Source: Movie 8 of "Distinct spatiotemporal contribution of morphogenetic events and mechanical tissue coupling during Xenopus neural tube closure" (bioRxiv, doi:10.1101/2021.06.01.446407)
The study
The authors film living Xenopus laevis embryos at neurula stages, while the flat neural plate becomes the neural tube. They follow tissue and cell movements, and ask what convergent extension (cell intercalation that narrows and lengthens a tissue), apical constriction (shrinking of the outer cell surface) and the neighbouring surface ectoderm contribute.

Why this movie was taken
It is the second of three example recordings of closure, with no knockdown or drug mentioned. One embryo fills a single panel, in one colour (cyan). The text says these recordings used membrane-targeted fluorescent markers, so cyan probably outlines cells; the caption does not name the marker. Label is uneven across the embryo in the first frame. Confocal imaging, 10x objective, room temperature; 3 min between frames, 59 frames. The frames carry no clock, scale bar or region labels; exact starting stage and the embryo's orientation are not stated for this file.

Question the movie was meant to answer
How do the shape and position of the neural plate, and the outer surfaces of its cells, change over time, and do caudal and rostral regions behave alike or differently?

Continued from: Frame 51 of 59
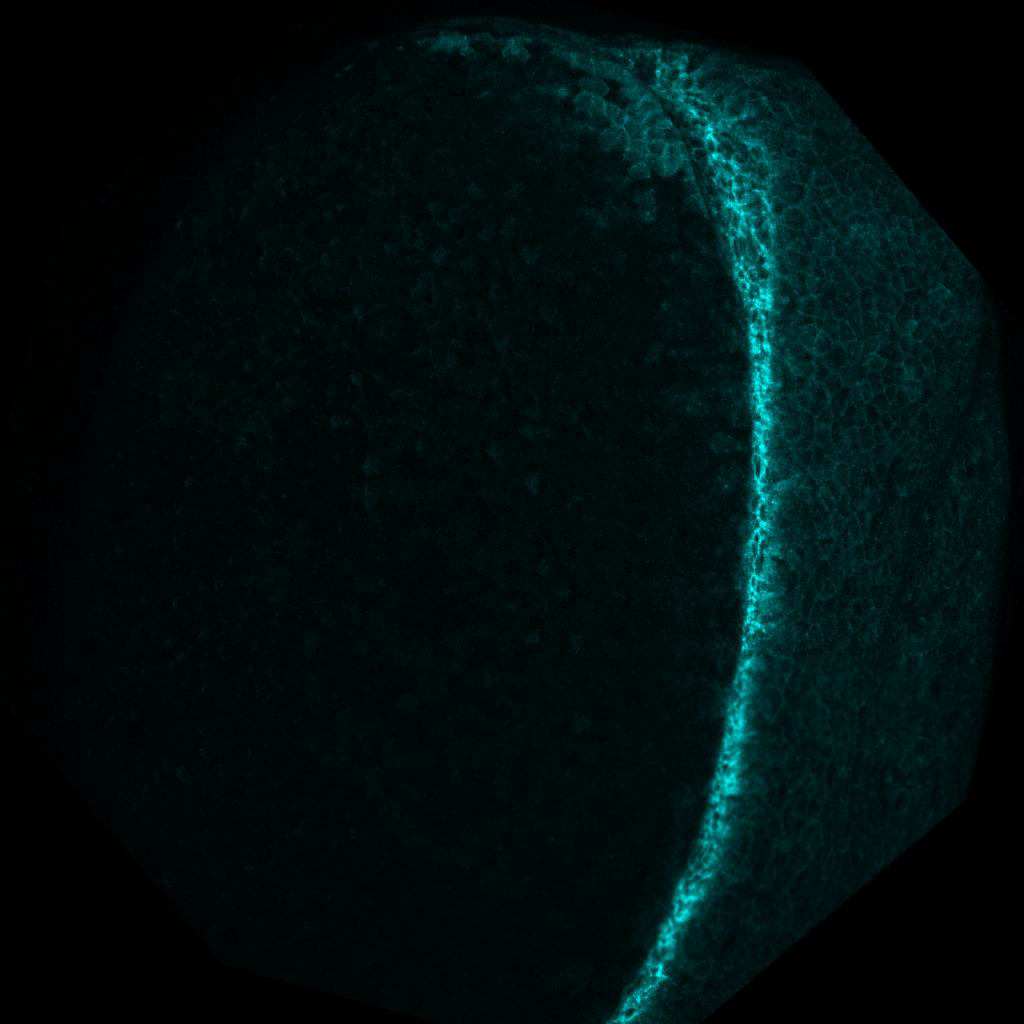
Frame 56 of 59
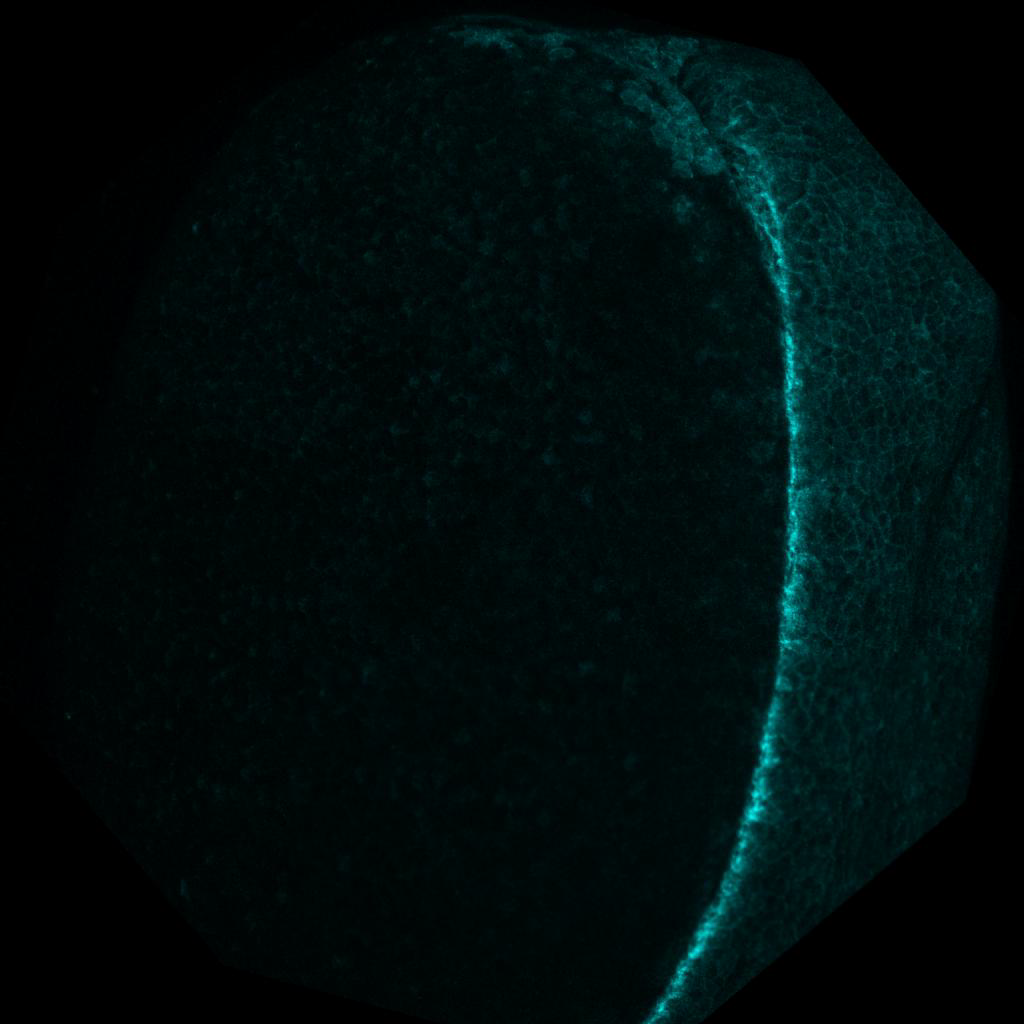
The neural folds are meeting along most of the visible axis, with the rostral region narrowing fastest. In 15 minutes the bright plate cells at the rostral limit disappear from the surface. The large ectodermal cells now lie against polygonal cells of the opposite side across a dark, oblique crease, so both sheets have probably covered the plate there. Just caudal to that crease, a tapering stretch of plate a few cells wide is still exposed: it is the widest opening left, so this part of the rostral plate closes after the middle and caudal groove.

The mid-length slit has thinned to a nearly single line, pinched almost shut just caudal to the middle. The caudal strip also loses roughly a quarter to a third of its width. In these thin stretches individual apical faces can no longer be resolved, so constriction can't be separated from burial.

The seam again shifts away from the large-cell side, partly through rolling, but ectoderm on that side travels more than twice as far as its opposite, so the sheets truly approach. Beside the seam, crosswise-stretched membranes suggest cells being drawn in. Apposition is clear in places; fusion is not.

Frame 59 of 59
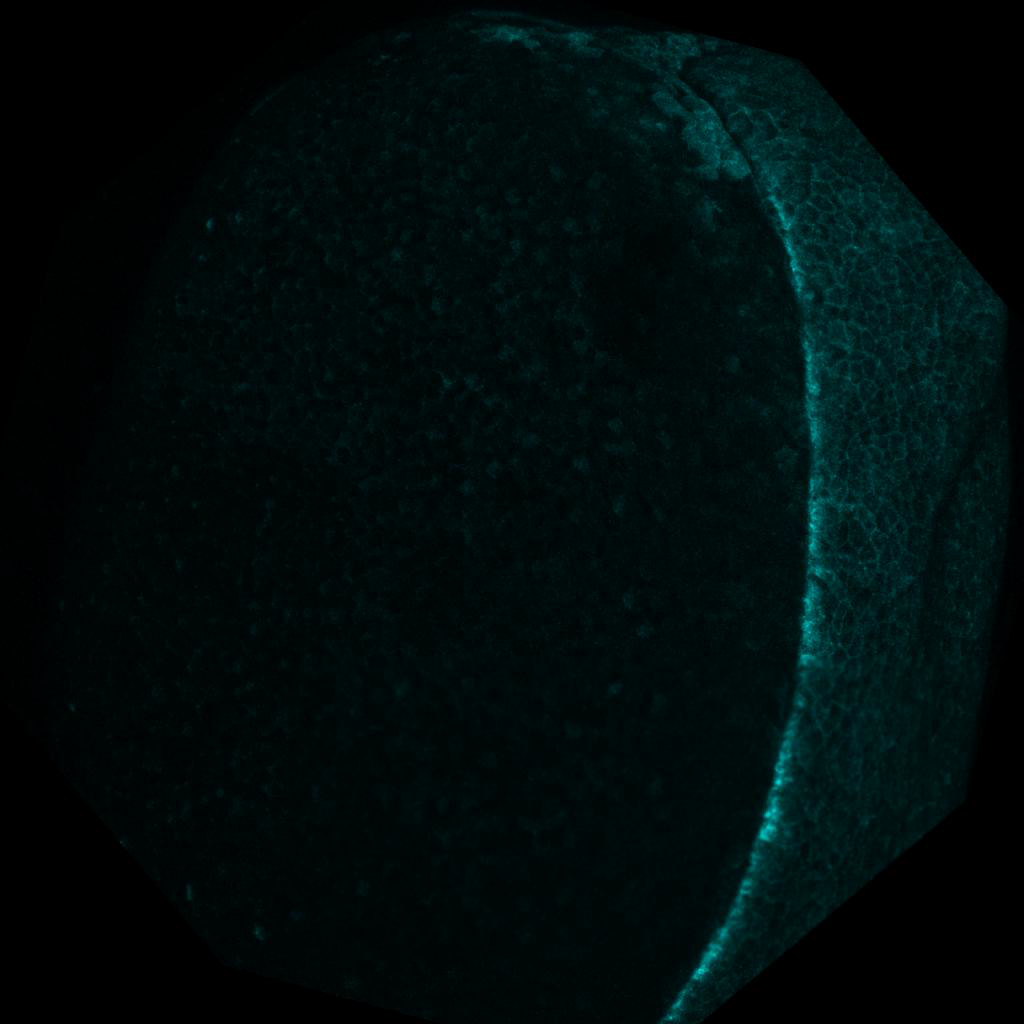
The neural folds are now pressed together along the whole visible axis, and the surface ectoderm is covering the last exposed plate. Over 9 minutes the tapering rostral remnant shrinks to a thin line as the large ectodermal cells slide against the polygonal sheet opposite. The line of plate at the seam dims along most of its length, consistent with plate cells sinking out of view, while the already thin caudal strip narrows only a little. A dark rostral crease persists, so the surface there is not yet smooth.

Seam and ectoderm on both sides now shift the same way, so rolling of the embryo accounts for much of this late movement. The large-cell-side ectoderm still moves about twice as far as the opposite sheet, partly because the latter lies nearer the embryo's curved edge, so any remaining true approach is slow. On the opposite side, polygonal cells reach almost to the seam rostrally, with less crosswise stretching, though short crosswise membranes remain farther caudally.

The sharp label boundary now at the meeting line separates the two ectodermal sheets, which began on opposite sides of the plate. It is not the lengthwise step once seen within the plate, which is no longer visible. Closure was regional: the mid-length groove narrowed to a slit first, then the wider rostral plate closed rapidly. The remaining line may be buried plate or joined margins; fusion, and ectoderm separating from the tube, would need depth to confirm.

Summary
The neural plate narrows, lengthens except rostrally, folds inward and is covered by surface ectoderm. From 0 to 72 min (frames 1–25) the middle and caudal plate narrow to just over half and lengthen by about half, while losing under a fifth of their exposed area. Their apical faces do not elongate to match, so superficial cells probably exchange neighbours; deep cells are unseen. The rostral plate narrows less, hardly lengthens and moves rostrally.

From 72 to 120 min (frames 25–41) lengthening fades and exposed area falls by almost half in rostral, middle and caudal plate alike. By 120 min fold-like borders flank the plate and many apical faces are small and crowded. Actomyosin constriction, known from other work, could contribute to bending. Broad ectodermal cells advance medially with the fold on their side.

Between 120 and 150 min (frames 41–51) the mid-length groove becomes a slit. The rostral funnel follows, with only a tapering stretch exposed at 165 min (frame 56). At 174 min (frame 59) the folds are apposed along the visible axis. Fusion is not shown.

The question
The movie answers this partly. It is clear about plate shape and position: the broad plate (frame 1) becomes a longer, narrower strip (frame 17), a groove (frame 41), a slit (frame 51) and a seam (frame 59).

Regions differ. Early convergent extension is a middle and caudal behaviour; the rostral plate is carried rostrally with little lengthening. The rostral plate then stays a wider funnel and closes last, quickly (frames 47–59). Rostral and caudal identities are inferred from shape, and part of the caudal strip leaves view.

Apical surfaces are answered less well. Exposed area shrinks in both regions from about frame 25, mostly after convergent extension has slowed, so the two phases overlap little. Constriction, squeezing, tilt and curvature cannot be separated, and single cells are not resolved late. Rolling also distorts positions.

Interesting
1. Closing speed at mid-length is nearly steady. The ectodermal sheets beside it approach at almost the same rate from frame 1 to frame 47, then slow, although the mechanism changes from lengthening to area loss. Rostrally, approach speeds up several-fold over the same period. Convergence may hand over smoothly to folding in the trunk, while the rostral plate depends mainly on the later phase. Confidence is moderate; curvature-corrected 3D tracking of fold margins would test it.

2. The lengthwise label step stays coherent from frame 1 to frame 41, even though superficial cells beside it apparently rearrange. Rearrangement may be local, with little mixing across this line. The bright strip beside the step is among the last plate tissue exposed, so the step may lie near the midline; the final label boundary is between the two ectodermal sheets and does not test this. Confidence is moderate for coherence, low for position. Labelling left and right cells differently, with separate deep-cell labels, would test it.

3. Membranes beside the seam stretch crosswise on one side (frame 51), then do so less rostrally by frame 59. Marginal cells may be under medial tension, perhaps from constricting plate cells, or may be tilted under the fold. Confidence is low, and weak label could hide a matching pattern opposite. Laser cuts beside the seam plus optical cross-sections would distinguish these.

